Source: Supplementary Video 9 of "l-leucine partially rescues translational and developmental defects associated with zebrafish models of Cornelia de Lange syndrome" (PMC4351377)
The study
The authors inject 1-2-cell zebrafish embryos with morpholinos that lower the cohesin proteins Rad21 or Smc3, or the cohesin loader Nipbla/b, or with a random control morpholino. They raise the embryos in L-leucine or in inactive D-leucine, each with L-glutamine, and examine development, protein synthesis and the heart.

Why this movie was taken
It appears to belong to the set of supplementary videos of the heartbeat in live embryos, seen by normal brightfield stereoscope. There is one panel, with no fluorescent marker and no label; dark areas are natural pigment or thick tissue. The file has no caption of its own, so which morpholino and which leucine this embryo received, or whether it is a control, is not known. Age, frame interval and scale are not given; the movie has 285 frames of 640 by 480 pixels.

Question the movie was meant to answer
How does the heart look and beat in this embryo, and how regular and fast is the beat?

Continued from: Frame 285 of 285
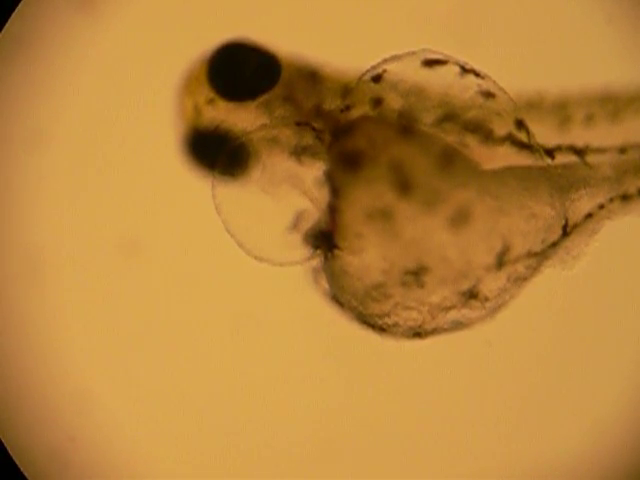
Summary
A zebrafish heart should fill its atrium from the yolk, pass blood to the ventricle and eject it toward the gills and body. This embryo's heart beats steadily but moves little blood that can be seen. From frame 1 the pericardium is distended and a second fluid blister lifts the skin behind the head. The heart is pale, stretched tissue, with a lobe beneath the head and a strand running to the yolk, in line and not side by side.

Thirteen strokes occur, peaking near frames 7, 29, 51, 72, 94, 116, 138, 159, 182, 203, 226, 247 and 269. In each, the strand swings toward the pericardial cavity in about four frames, recoils past its rest position, relaxes and pauses. The lobe's outer border is drawn inward near the peak, and its lower border draws in about six frames after it. The strand's excursion is only about 3% of the eye's width. A reddish streak on the yolk front, possibly blood, never visibly advanced. The swellings persisted throughout, so weak pumping and oedema coexist, but which came first is unknown.

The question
The movie answers most of this. The heart looks pale, stretched and perhaps unlooped inside a severely swollen pericardium. Its beat is very regular: the interval is 21.8 frames on average and varies by about 2%, with no missed or early beat. The strokes are shallow, neither part visibly empties, and the streak doesn't move, so output is probably low.

The rate is known only per frame. At 25 to 30 frames per second it would be about 70 to 80 beats a minute, against about 140 to 170 in normal embryos of two to three days (PMC13262856). In three companion films of the same study, two of larvae without large swellings and one with a swollen pericardium, hearts beat every 11 to 12 frames. If all were filmed at one speed, this heart beats at about half their rate. Age, temperature, anaesthetic and treatment are not given, so the slowness can't be attributed to cohesin loss or leucine.

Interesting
1. A regular pacemaker coexists with very small wall movement. This is clear. Poor contractility, a nearly empty lumen or stretching by the oedema could each explain it. High-speed imaging of a myl7 reporter with a calcium sensor would show whether normal impulses meet weak muscle, and draining the pericardium would test the stretching.

2. The part of the strand nearest the yolk reaches its limit about two frames before the part nearest the lobe, and the lobe's lower border draws in about four frames after the strand recoils. This fits activation from inlet to ventricle, as in normal embryos (PMC3473062). I'm moderately sure of the order and less sure that the lobe contracts by itself, because the strand could pull it. Chamber-specific reporters would settle this.

3. The heart looks pale while a reddish streak persists at the yolk front. Blood may be scarce or held up before the inlet, as in weakly beating tbx20 mutants with congested inflow (PMC5132222). I'm moderately sure of the pallor and less sure the streak is blood. Haemoglobin staining and a red-cell reporter such as gata1:dsRed would test this.

4. Fluid collects behind the head as well as around the heart. Its cause is uncertain: venous back-pressure, leaky vessels or failed osmoregulation by the pronephric kidney or skin. Kidney clearance and vessel leakage of injected fluorescent dextran, compared with silent-heart embryos, could separate these.

